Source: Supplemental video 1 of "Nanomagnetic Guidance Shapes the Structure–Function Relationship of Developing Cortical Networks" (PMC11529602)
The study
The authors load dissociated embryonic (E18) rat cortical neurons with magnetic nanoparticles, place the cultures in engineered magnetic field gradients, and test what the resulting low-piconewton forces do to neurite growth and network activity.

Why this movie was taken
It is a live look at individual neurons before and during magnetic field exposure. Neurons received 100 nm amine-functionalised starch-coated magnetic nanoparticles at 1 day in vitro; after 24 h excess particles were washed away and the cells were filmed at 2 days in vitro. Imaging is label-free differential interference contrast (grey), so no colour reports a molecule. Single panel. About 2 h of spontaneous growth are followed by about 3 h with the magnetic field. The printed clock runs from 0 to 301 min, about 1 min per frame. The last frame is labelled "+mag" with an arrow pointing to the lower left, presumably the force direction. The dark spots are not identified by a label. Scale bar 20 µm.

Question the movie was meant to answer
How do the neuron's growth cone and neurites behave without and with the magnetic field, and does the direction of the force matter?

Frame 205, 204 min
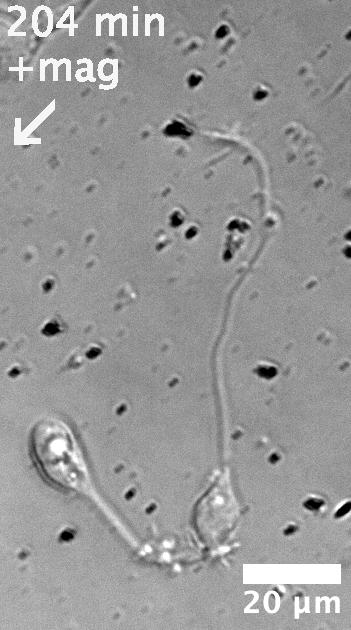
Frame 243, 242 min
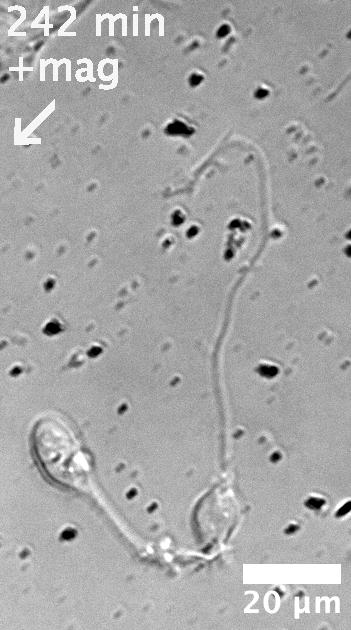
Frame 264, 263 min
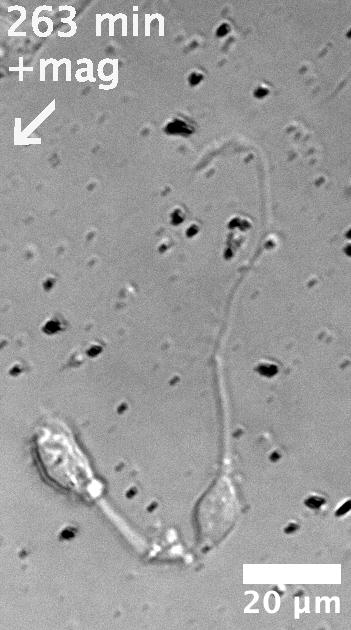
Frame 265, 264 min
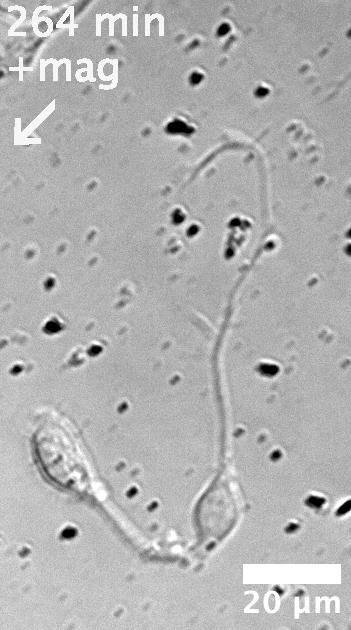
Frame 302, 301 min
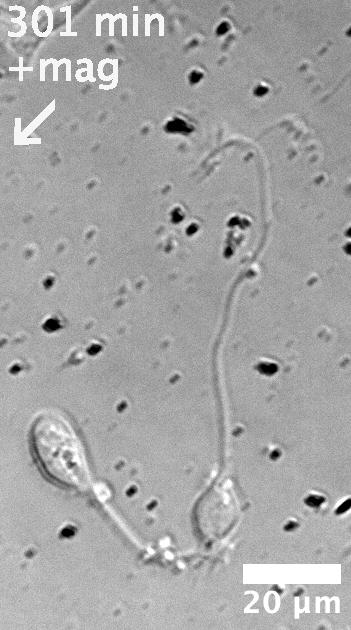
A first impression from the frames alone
The axon makes a hairpin: brief reaches become a lasting arm along the arrow and partly back toward its own soma, and the arm is rebuilt after collapse. Seen: before the field the tip retracts, explores and leans briefly without a lasting side arm. With the field on, transient reaches give way from about frame 216 to a smooth arm past the bend. It collapses around frames 279-282 and is regrown on the same heading by about frame 290. Known: axons normally tend to persist in direction, and a smooth shaft behind the growth cone usually means microtubule consolidation. Inference: a directional bias acts at the tip, possibly low force shifting which filopodia are stabilised. The delay of about 95 min and the unmoved shaft argue for biased stabilisation rather than towing. A lean to the same side existed at frames 117-121, so cause is unproven.

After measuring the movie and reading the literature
Nerve tip hairpin: force or natural growth cycle?
One nerve fibre turned its tip roughly along a magnetic force and rebuilt that arm after collapse, but the lean began just before the field label and the collapse came as a natural travelling bulge reached the tip, so one film cannot show that the force caused the turn.

An axon tip that bends back along a drawn force arrow invites the reading that the force turned it. The tests that would show this, live filming with field off or reversed and in unloaded cells, are not among the paper's movies. What follows concerns one axon.

Seen: the arm is real. It is established at frames 211-216, holds to 278, collapses at 279-285 and is rebuilt largely on the same path (r = 0.82). Its straight part heads at 216 degrees, close to the arrow.

The contrast with the field-free period is weaker than first described. For about 45-50 minutes the axon carried an arm from the same region toward the upper right, at 33-37 degrees and nearly opposite the arrow. The lean to the left began at frames 116-119, before the field label. A side arm therefore needs no field, and the side was first taken without one.

Bulges climb the shaft from soma to tip, two before and three during the field, at about 2-3 um/min. They resemble published actin waves, which pull the growth cone back, merge with it and re-expand it; DIC shows shape only, so actin is inferred. Tip motility rose after 5 of 5 arrivals, more than shifted times give (p = 0.007), but strongly after only 3. The wave arriving near 280 coincides with the collapse, an all-round burst of filopodia and the regrowth. The waves near 67 and 204 had little effect, and the first arm's withdrawal and the left lean began with no wave arriving. Waves thus account well for the collapse and rebuilding, and less surely for the start of the arm; they say nothing about its direction.

Direction stays open. After the label, 95% of 101 scorable frames point left against 24% of 101 before, but these amount to about three linked choices, and the earlier count includes the opposite arm. The arm may also have followed its old track. In Supplemental video 2, 0 of 3 tip regions made a new arm along the arrow, although one shifted about 3 um that way. Towing is unlikely: the shaft stayed, and a particle on the axon moved about 6 um against the arrow at frames 127-136, though its identity is unknown.

The source paper prints this neuron in Figure 1f and states that growth cones followed the force. In the parts I read it does not discuss the waves, the collapse and rebuilding, or the early lean. The turn is thus already reported, and the rebuilding fits a known behaviour of young neurons. The useful lesson is to score heading after each wave, with controls.

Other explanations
1) Magnetic force biases which filopodia are stabilised: about 30-35%. For: heading 216 deg; headings in the left half in 95% of 101 scorable field frames against 24% of 101 before (frames not independent, about three choices in one axon); the arm returned to the left from an all-round burst at 281-282; population alignment 10.6% against 7.8% per 30 deg bin; region C of video 2 shifted about 3 um along the arrow. Against: lean at 116 precedes the label; before-field frames still include the older opposite arm, which inflates the contrast; 0 of 3 tip regions in video 2 made a new arm along the arrow; no control movie. 
2) Towing of the shaft by the field: under 5%. Shaft stays; the dark particle on the axon moved about 6 um distally, against the arrow, at frames 127-136, though it was already creeping distally before the field, moved back later, and its identity is unknown. Static debris median shift at most about 0.35 um. 
3) Old track or remnant filament guides the rebuilt arm: about 35% as a contributor. For: r = 0.82 overlap, thin leftward remnant at frame 280. Against: the older upper-right track was not refilled. 
4) Debris near the bend attracts filopodia: about 15%; they touch a large dark cluster at frames 205 and 224. 
5) Artefact of stage shift, focus or splice: under 3% for the arm.

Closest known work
Nearest: PMC5741660 (opened). Same: waves at 2-3 um/min in 1-2 DIV rat hippocampal neurons; growth cone retracts 15-20 um, merges with the wave, doubles in area. Differs: actin label, 2-3 waves per hour (here 5 in 5 h), no magnetic force, heading not the subject. 
PMC11529602 (source, opened): the turn itself. 
PMC5372798 (opened): tip retracts as the wave travels, advances when it merges; no heading. 
PMC13538037 (opened): soma waves retract neurites, then extend one. 
PMC7555211 (opened): live neurite outgrowth toward magnetic pillars, about 5 pN, few instances; starts at the soma. 
PMC12457675 (opened): ridges guide waves and tips in rat cortical neurons. 
Search openings only: PMC4805541, PMC11022966, PMC5962660. 
Left as new: in one axon, an arm lost during a wave episode was rebuilt on the same side in a magnetic field; I found no paper scoring heading per wave under force, but read few in full.

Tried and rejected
Drift, duplicates, stage jump and debris shift checked, rejected as cause of the arm. Component tracking lost the arm, replaced by template and ridge fit. First wave search missed the fifth wave and gave weak spurious lines; distal refit found it barely above background. My earlier claim that the tip changes state at every wave arrival was tested and narrowed: 3 of 5 strong, 2 weak, and changes without waves exist. Frame-wise heading percentages are not used as a significance test. Literature searches for regrowth on the same path and force-set heading gave no direct match.

